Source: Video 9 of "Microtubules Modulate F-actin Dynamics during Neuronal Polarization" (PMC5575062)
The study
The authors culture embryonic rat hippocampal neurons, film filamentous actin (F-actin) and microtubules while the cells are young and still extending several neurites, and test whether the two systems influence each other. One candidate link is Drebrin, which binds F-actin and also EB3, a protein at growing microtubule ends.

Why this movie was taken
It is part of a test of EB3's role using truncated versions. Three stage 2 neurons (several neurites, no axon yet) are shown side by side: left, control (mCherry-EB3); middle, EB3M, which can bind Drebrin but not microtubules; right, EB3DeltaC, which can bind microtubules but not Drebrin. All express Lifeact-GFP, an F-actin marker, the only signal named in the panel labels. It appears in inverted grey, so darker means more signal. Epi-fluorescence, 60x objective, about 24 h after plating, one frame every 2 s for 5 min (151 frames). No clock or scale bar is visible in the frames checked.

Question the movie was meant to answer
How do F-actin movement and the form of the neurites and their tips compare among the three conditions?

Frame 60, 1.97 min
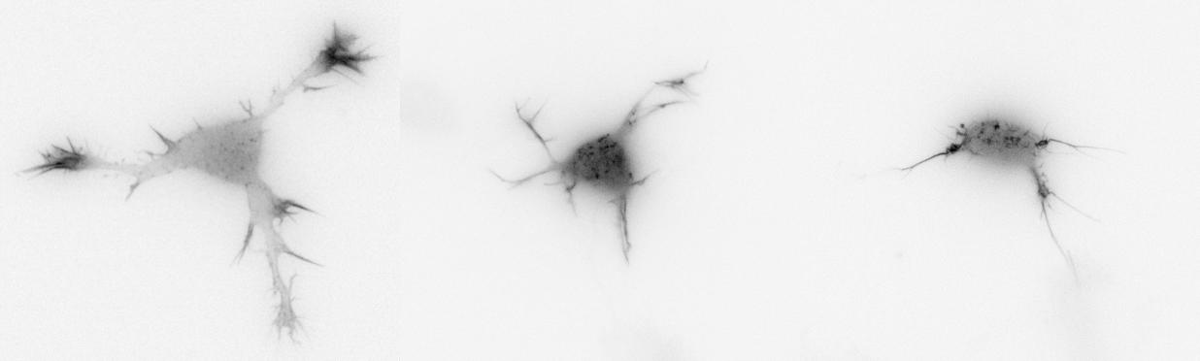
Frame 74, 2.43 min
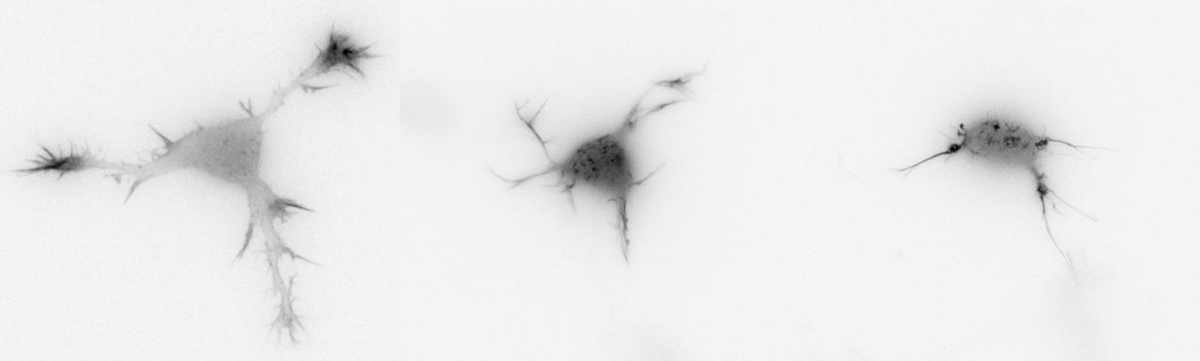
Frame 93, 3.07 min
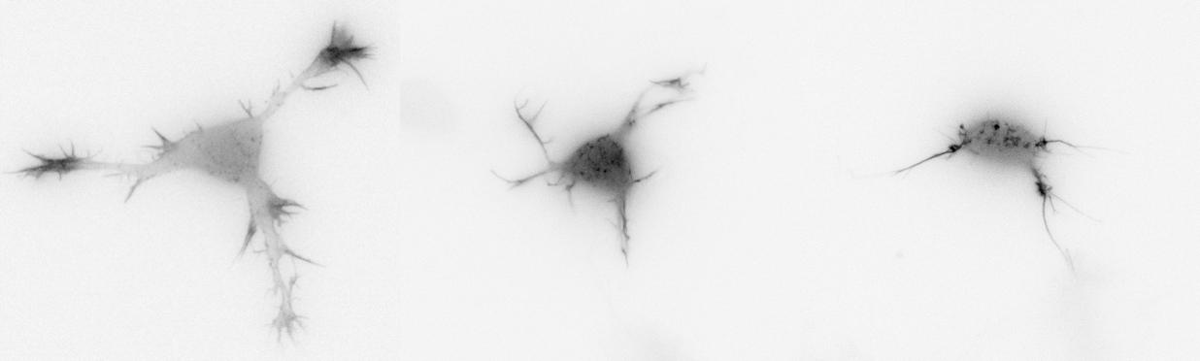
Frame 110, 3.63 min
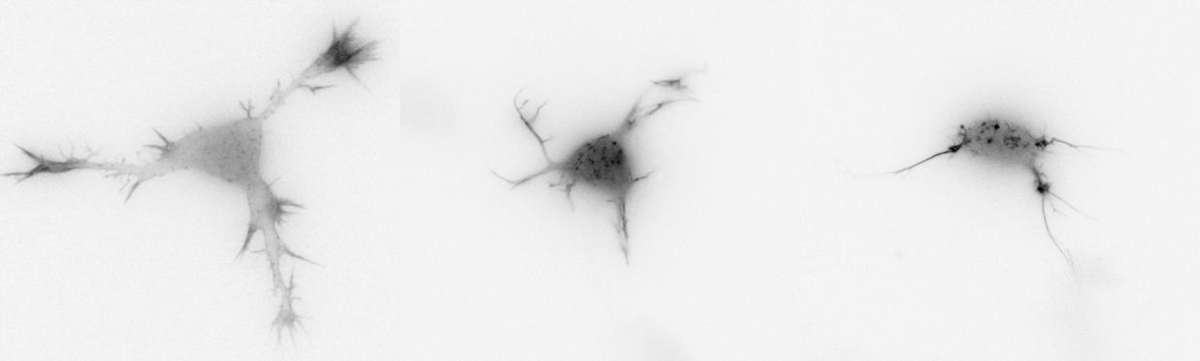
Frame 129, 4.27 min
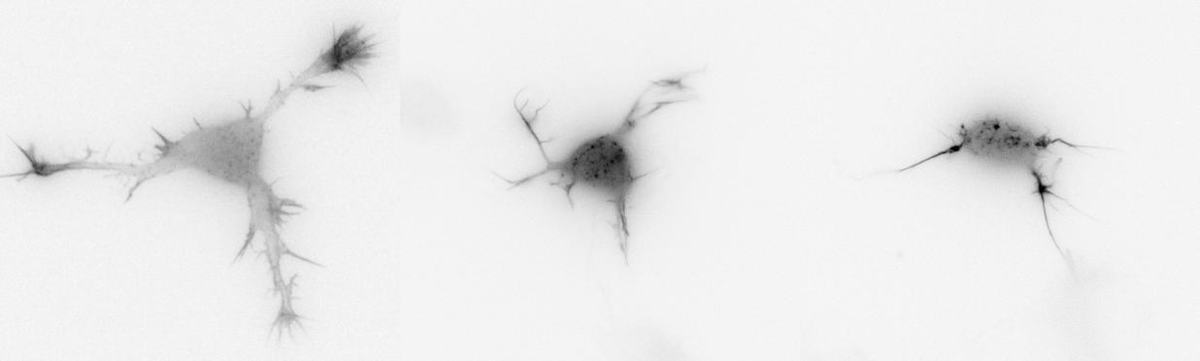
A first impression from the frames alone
Dense actin nodes sit near the soma on every EB3DeltaC neurite, the reverse of the main control cones. Seen: besides the spiky node described in the notes, the needle-like neurite has a dense bulb close to the soma, and the opposite short neurite has a compact, short-pronged Lifeact-rich patch near its base. Their distal parts are thin and much weaker. The two main control neurites have their strongest signal at the tips. Inference: actin assembly or trapping may be shifted toward the base, or former cones may have been left stranded there, instead of one accidental knot forming. It is one cell, and the control's third neurite also has a dense proximal protrusion, so this may not be specific to the construct.

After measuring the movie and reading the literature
Actin knots may be collapsed neurite tips
In the one EB3DeltaC neuron filmed, dense actin knots sit close to the cell body on all three processes, but what lies beyond them is as thin as filopodia, so the knots are more likely collapsed or stunted growth cones than actin moved to the wrong end of a neurite.

First, the limits. There is one EB3DeltaC cell, no tubulin image and no volume marker, so neither the cause nor the identity of the thin processes can be proved here.

What is seen is clear. A young neuron usually carries its actin-rich growth cones at the ends of its main neurites. In this cell Lifeact instead falls from base to tip on three of three processes, while two of three control neurites peak distally and the third has no dominant tip peak. Drift, focus, bleaching and clipping do not explain it. The pattern exists from frame 1. Only the lower node changes strongly, gaining about 30% in a tight box; the left and right nodes gain 12-13% and stay put. The lower node tightens until about frame 111 and then loosens in a larger box.

What it means is less certain. The comparison with control neurites probably mixes unlike parts. Beyond the nodes, all three processes are mostly 3.0-3.5 px wide, like control filopodia, whereas control shafts are 8.5-15 px. In Video 7, the same measure separates four of four EB3-positive neurites from two filopodia, though by a small margin: 5.5 px against about 4. Filopodia fan out from the lower node. In Fig. 6d, red EB3 fills control shafts but red EB3DeltaC is visible only in the soma. I infer that the nodes are collapsed or stunted cones, with filopodia or retraction fibres beyond: about 65%.

Several results hold that figure down. No open cone is seen collapsing. The lower node's centroid shows no net retraction. Two of three nodes barely change. The nodes themselves contain no visible red, so they may never have belonged to a microtubule-filled neurite. A control tip also tightens mildly.

Nor is the pattern unique to the construct: in the one drebrin-siRNA cell, four of four processes peak near the soma, one only mildly, and the authors call such cells collapsed. Poor health or over-expression remains possible.

The paper pictures this cell and reports 0.22 cones per EB3DeltaC cell against 1.86 in control. The passages searched do not mention node position. The nearest known work followed growth cones collapsing into bulbs or leaving straight retraction fibres. What is left as new is small: node position in one cell and the build-up of one node. Tubulin and a volume marker in many cells would decide; microtubules running far beyond the nodes would refute this reading.

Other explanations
1. Inward shift of actin assembly along true microtubule-containing neurites (the first reader's idea): about 12%. For: base-heavy on 3 of 3; 1 of 3 nodes clearly gains signal. Against: filopodial width; no visible EB3DeltaC beyond the soma, weak because of display scaling.
2. Actin clumps at the soma edge that were never growth cones: about 10%. For: left and right nodes lie against the soma and contain no visible red. Against: the lower node lies on a short shaft and carries several filopodia.
3. Local volume rather than F-actin enrichment: about 8%. For: no cytosolic fill. Against: 1 of 3 nodes rises from 129 to 225 at the 99th percentile with a flat soma. Not excluded for the other two.
4. Actin wave: about 3%. No sustained outward travel in 3 of 3 kymographs.
5. Imaging artefact: under 2%.
Poor health, over-expression or Lifeact effects could be the cause of collapse instead of the construct (chance not separable with one cell; a check for probe effects). This is a question of cause, compatible with the best explanation.

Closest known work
Nearest opened: PMC3705140 (passages read), Lifeact and microtubule imaging of NG108-15 cones; type I collapse condenses the cone into a bulb or leaves straight retraction fibres, type II folds filopodia. Same: compact actin node with thin fibres. Differs: cell line, no EB3 construct, collapse followed from an open cone with microtubules seen.
PMC5575062 (source; passages read): same cell; reports collapse. What remains as new is only the node position on 3 of 3 processes and the build-up of 1 of 3.
PMC9917429 (passages read): acute EB1 loss retracts neurites; EB1, not EB3; no basal nodes in passages read.
PMC5690639 (passages read): actin probes can change neuron shape.
PMC5741660 (abstract in search only): actin waves move from neurite base to tip; not seen here.

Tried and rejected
Drift, focus loss, duplicate frames, bleaching, clipping: rejected as causes. 'All nodes form from frame 56': rejected; 3 of 3 positions are base-heavy from the start and only 1 of 3 changes strongly. Node retraction during the movie: not supported by centroids. Transfer from the distal shaft into the lower node: not supported; that shaft box rose 29,926 to 35,517, although node halo makes it imprecise. Lasting compaction: not supported; radius of gyration recovers in the larger box though not in the tighter one, 8.6 to 7.1. 'All control neurites peak at tips': false, 2 of 3. Video 8 width test: si_left reads 16-17 px over its inner half because the path overlaps the soma edge; the other three are 3.0-5.5 px.

